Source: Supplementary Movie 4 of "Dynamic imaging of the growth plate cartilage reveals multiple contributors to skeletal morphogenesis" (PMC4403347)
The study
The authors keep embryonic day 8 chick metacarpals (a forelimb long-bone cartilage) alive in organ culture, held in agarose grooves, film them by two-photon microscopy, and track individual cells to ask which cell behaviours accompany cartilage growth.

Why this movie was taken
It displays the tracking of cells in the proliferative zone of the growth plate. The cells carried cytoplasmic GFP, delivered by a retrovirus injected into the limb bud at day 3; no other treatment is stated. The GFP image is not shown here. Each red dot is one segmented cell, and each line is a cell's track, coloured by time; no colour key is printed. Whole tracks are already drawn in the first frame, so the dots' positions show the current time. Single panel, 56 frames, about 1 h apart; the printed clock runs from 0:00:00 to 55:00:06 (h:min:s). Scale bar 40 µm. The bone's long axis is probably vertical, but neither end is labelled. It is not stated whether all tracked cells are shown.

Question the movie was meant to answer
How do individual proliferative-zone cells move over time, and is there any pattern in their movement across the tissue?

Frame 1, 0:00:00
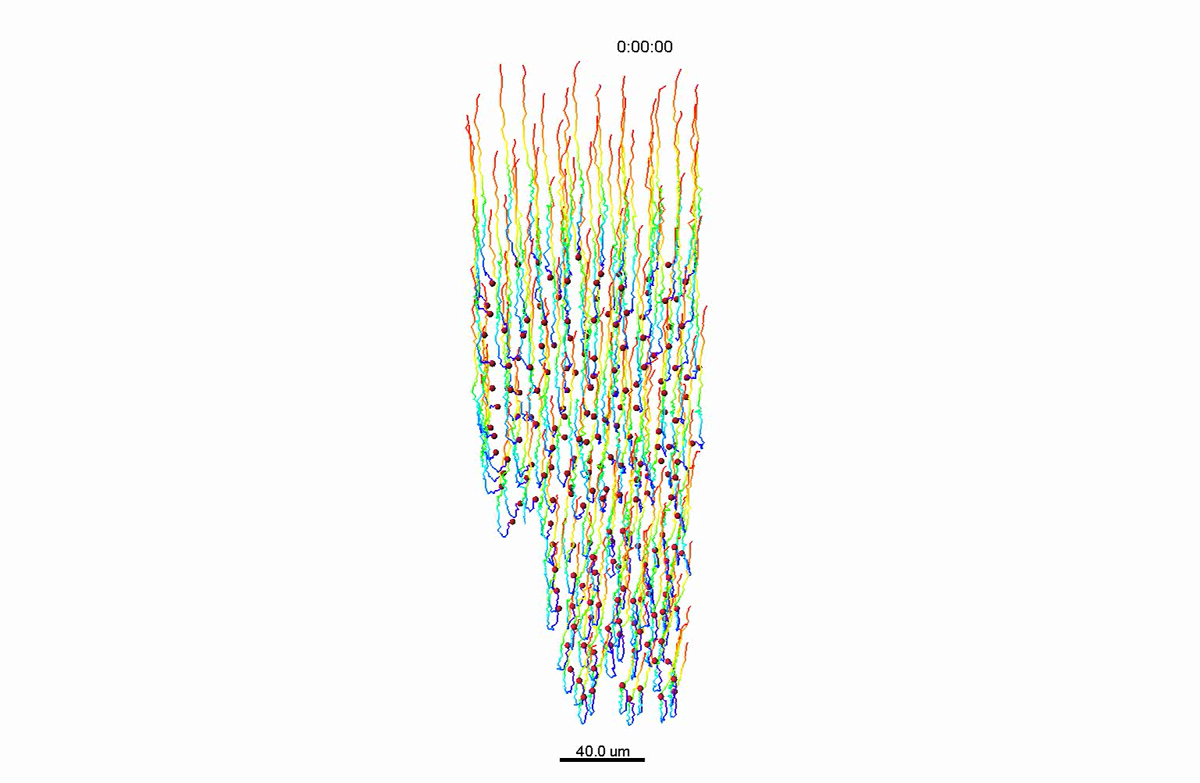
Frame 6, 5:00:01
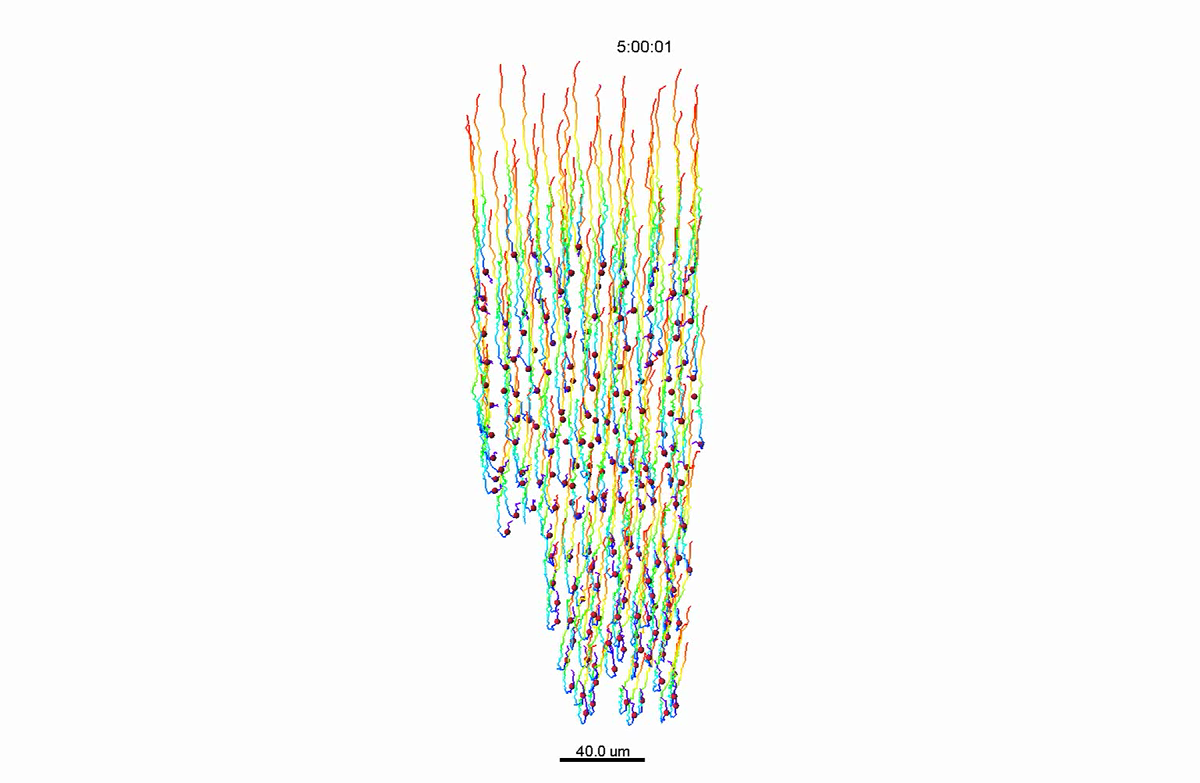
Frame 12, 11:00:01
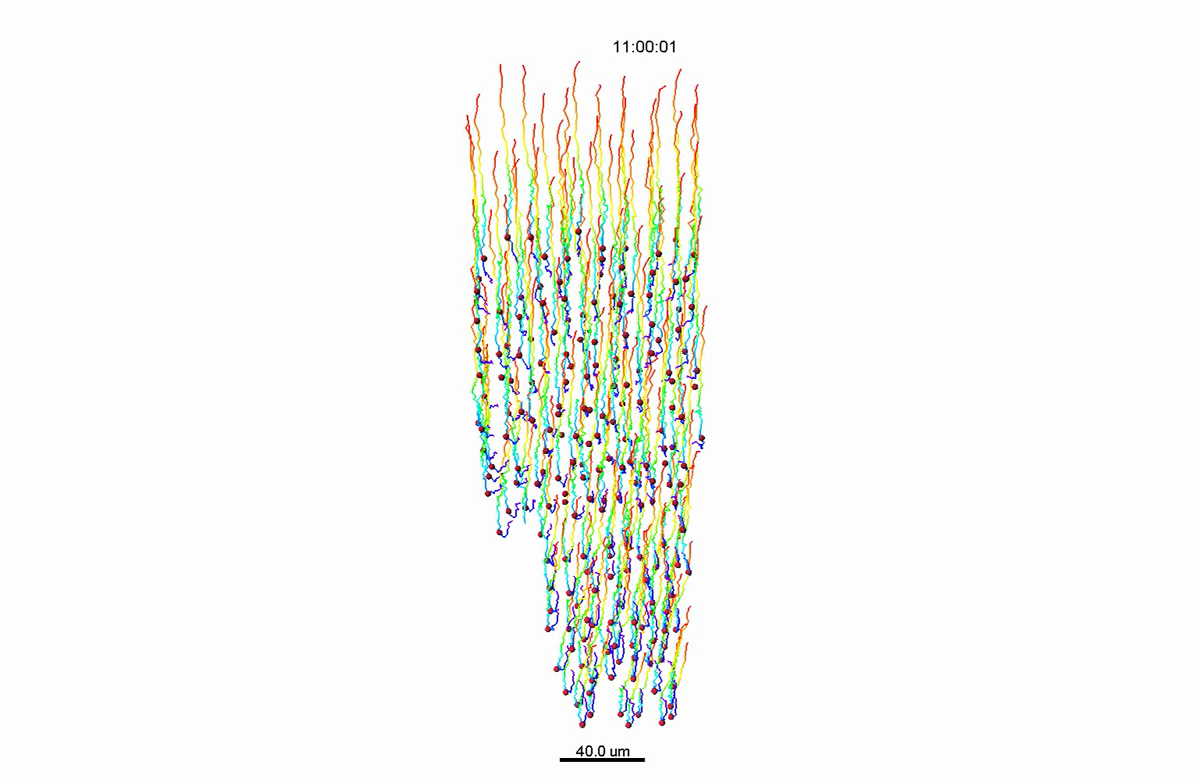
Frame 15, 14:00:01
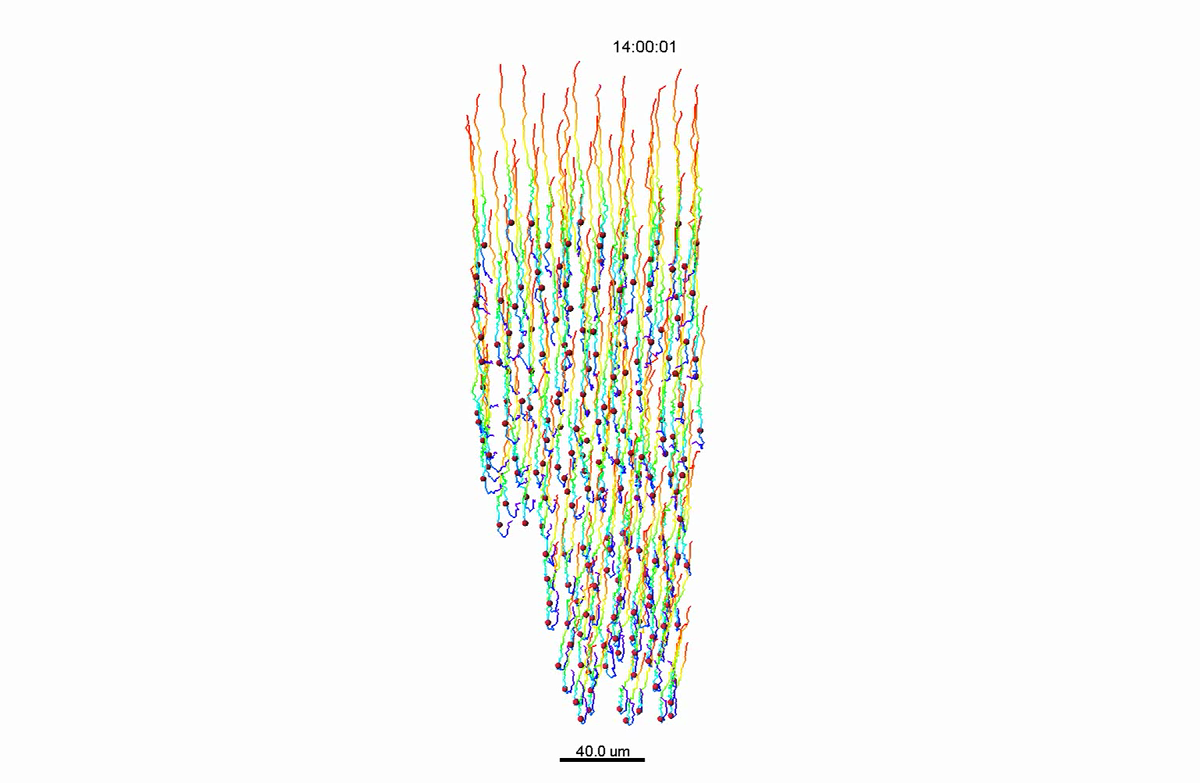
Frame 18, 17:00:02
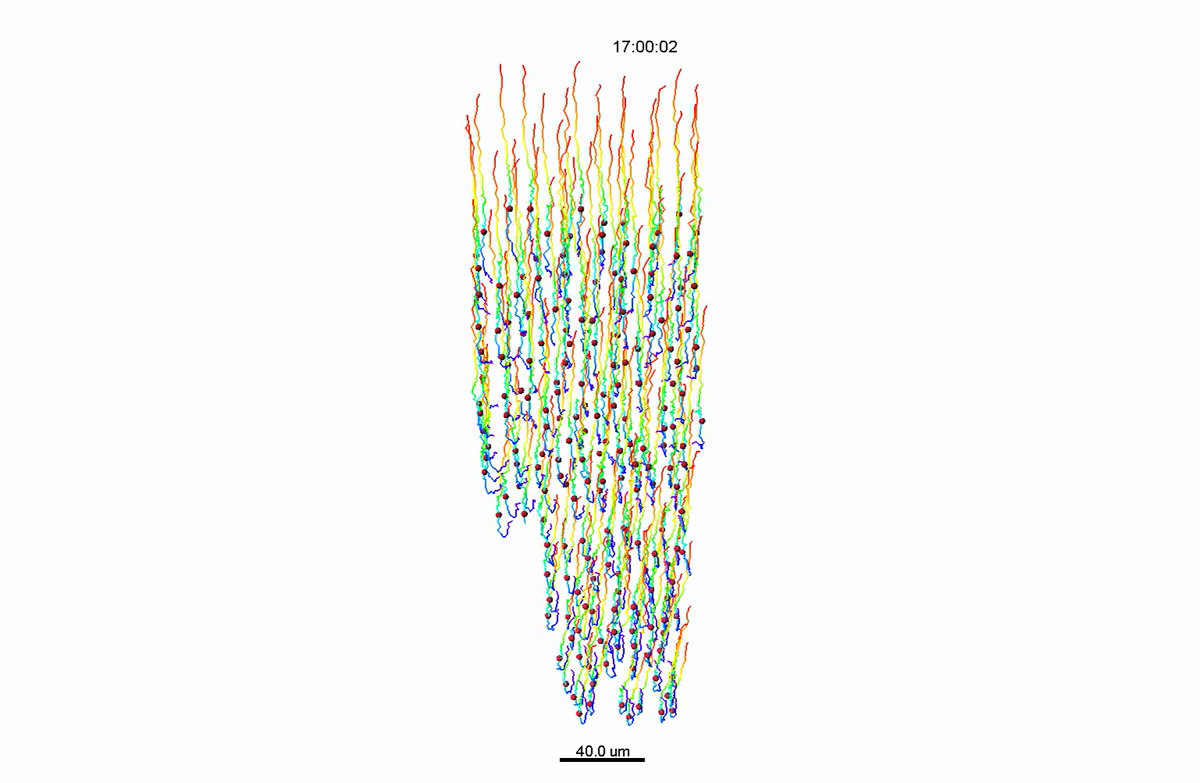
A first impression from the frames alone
Near-equal two-way spreading changes to lengthwise stretch within about an hour, alongside a step in drift. Until about 7 h the cells part at roughly 1.1-1.3% per hour both along and across the axis. Widening then drops to about 0.4% while lengthening stays near 1%. At the same time cells at every level gain about 1.5 µm per hour of upward motion. Simple exhaustion of isotropic swelling should slow both directions together and gradually, so loss of only the sideways part suggests a lateral limit was reached. Inferred candidates are contact with the groove wall, perichondrial tension or collagen taking up load. Contact could also convert blocked widening into lengthwise displacement, which would link the two changes.

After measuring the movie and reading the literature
Cartilage stops widening before lengthening slows, already reported
In one cultured piece of chick bone cartilage, cells first spread about equally in width and length, then the widening faded a few hours before the lengthening also faded, a pattern the authors had already plotted and discussed.

No experiment here varies the groove, the perichondrium or the medium, and only one chick explant was filmed, so the cause of this pattern cannot be tested. The pattern itself is already in the paper.

I tracked about 200 cell markers per frame on the authors' companion movie. Up to 7 h, widening was 1.14% and lengthening 1.24% per hour; from 7 to 11 h they were 0.46% and 1.01%. Split into six blocks, widening fell in five; the lower right did not change. The jump in drift is real too: the median cell gains 1.65 µm/h of upward motion at 7 h, positive in 92% of 166 cells, and the GFP image moves the same way.

Two parts of the reading fail or weaken. The fall in widening looks spread over hours: a one-hour step gave a fit this gradual in 0.5% of simulations, though resampling cells leaves a sharper fall possible. And lengthening fades too: 2,950 of 3,042 lengthwise cell pairs separate more slowly at 16-28 h than at 0-7 h. The first reader missed this by stopping at 12 h. Width leads by 4.7 h for the whole block and in five of six blocks; the upper left is reversed, with unstable fits.

Lost widening is not turned into lengthening overall: the summed rate falls from 2.57 to 0.29% per hour, and between 0-7 and 7-11 h in five of six blocks. Against me, lengthening in the top third rose between 4 and 15 h, after an early higher value. The right flank also slows before the left, which serial wall contact or simple sideways drift could both give. Wall contact therefore stays possible but unlikely.

The drift jump has the same size at every height, and a second follows at 11 h. I infer that the specimen or field moved as a block. Because it coincides with the fall in widening, a shared cause is not ruled out.

The quail movie does not repeat the sequence; it is mainly lengthwise from its first hour, but differs in species, label and depth.

Fig. 4f shows width flattening at about 8-10 h while length continues, slows and later speeds up. The Discussion says matrix deposition is fastest on both axes for 10 h, then mainly lengthwise, and ties this to cell spreading. Fig. 2c and Supplementary Fig. 3c show the drift phases. What remains is finer timing in one explant and an unexplained rigid shift.

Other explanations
(a) Groove wall, with blocked widening turned into lengthening. FOR: the right flank slows first (0.73 to 0.18 µm/h) while the left keeps about -0.5 until 12 h; agarose touches the stem; in the top third lengthening rose 0.42, 0.81, 0.95% per h over 4-7, 7-11, 11-15 h (but was 1.79 at 0-4 h); in the lower right block the summed rate rose slightly, 1.41 to 1.55. AGAINST: lengthening for the whole block falls, the summed rate falls in 5 of 6 blocks, and sideways drift would give the same flank asymmetry. Fig. 1e,f is too coarse to show contact. About 12%.
(b) Perichondrium or collagen taking sideways load. FOR: an earlier, graded width plateau; a dense sheath is visible in Supp. Fig. 2. AGAINST: no load measured; quail lacks the sequence. About 20%.
(c) Tilt, depth motion or projection. FOR: z moves in the first 10 h (Fig. 2c, Supp. Fig. 3b). AGAINST: the box and polygon analyses agree, though from the same data. About 10%.
(d) Tracking error: stable counts, same result in the paper's analyses. Under 3%.

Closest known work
PMC4403347 (opened): same explant, same result, attributed to ECM deposition. Left as new: only a numerical lag, graded rather than one-hour timing, and a rigid shift at 7 and 11 h, in one explant. PMC6037772 (passages opened): mouse ulna explants over 18 h, gradual mainly matrix-based area growth in the proliferative zone; no width-to-length switch in the passages read. PMC5634781 (passages opened): chick metacarpal explants for 12-16 h, division and pivoting; no strain timing in the passages read. PMC11509684 and PMC5417851: openings only. Five searches found nothing on sideways limits of cultured rudiments; older and non-open work was not covered.

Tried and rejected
Fits spoiled by clock glyphs were discarded. A single one-hour step for widening is disfavoured, not excluded. Conversion of blocked widening into lengthening is not seen for the whole block; the top third and the lower right block are exceptions. Brightness jump at 7 h: mean GFP moves smoothly, 100.0, 100.7, 102.7; slow depth motion remains possible. My first claim that widening fell in every region was too wide: it is 5 of 6 blocks.

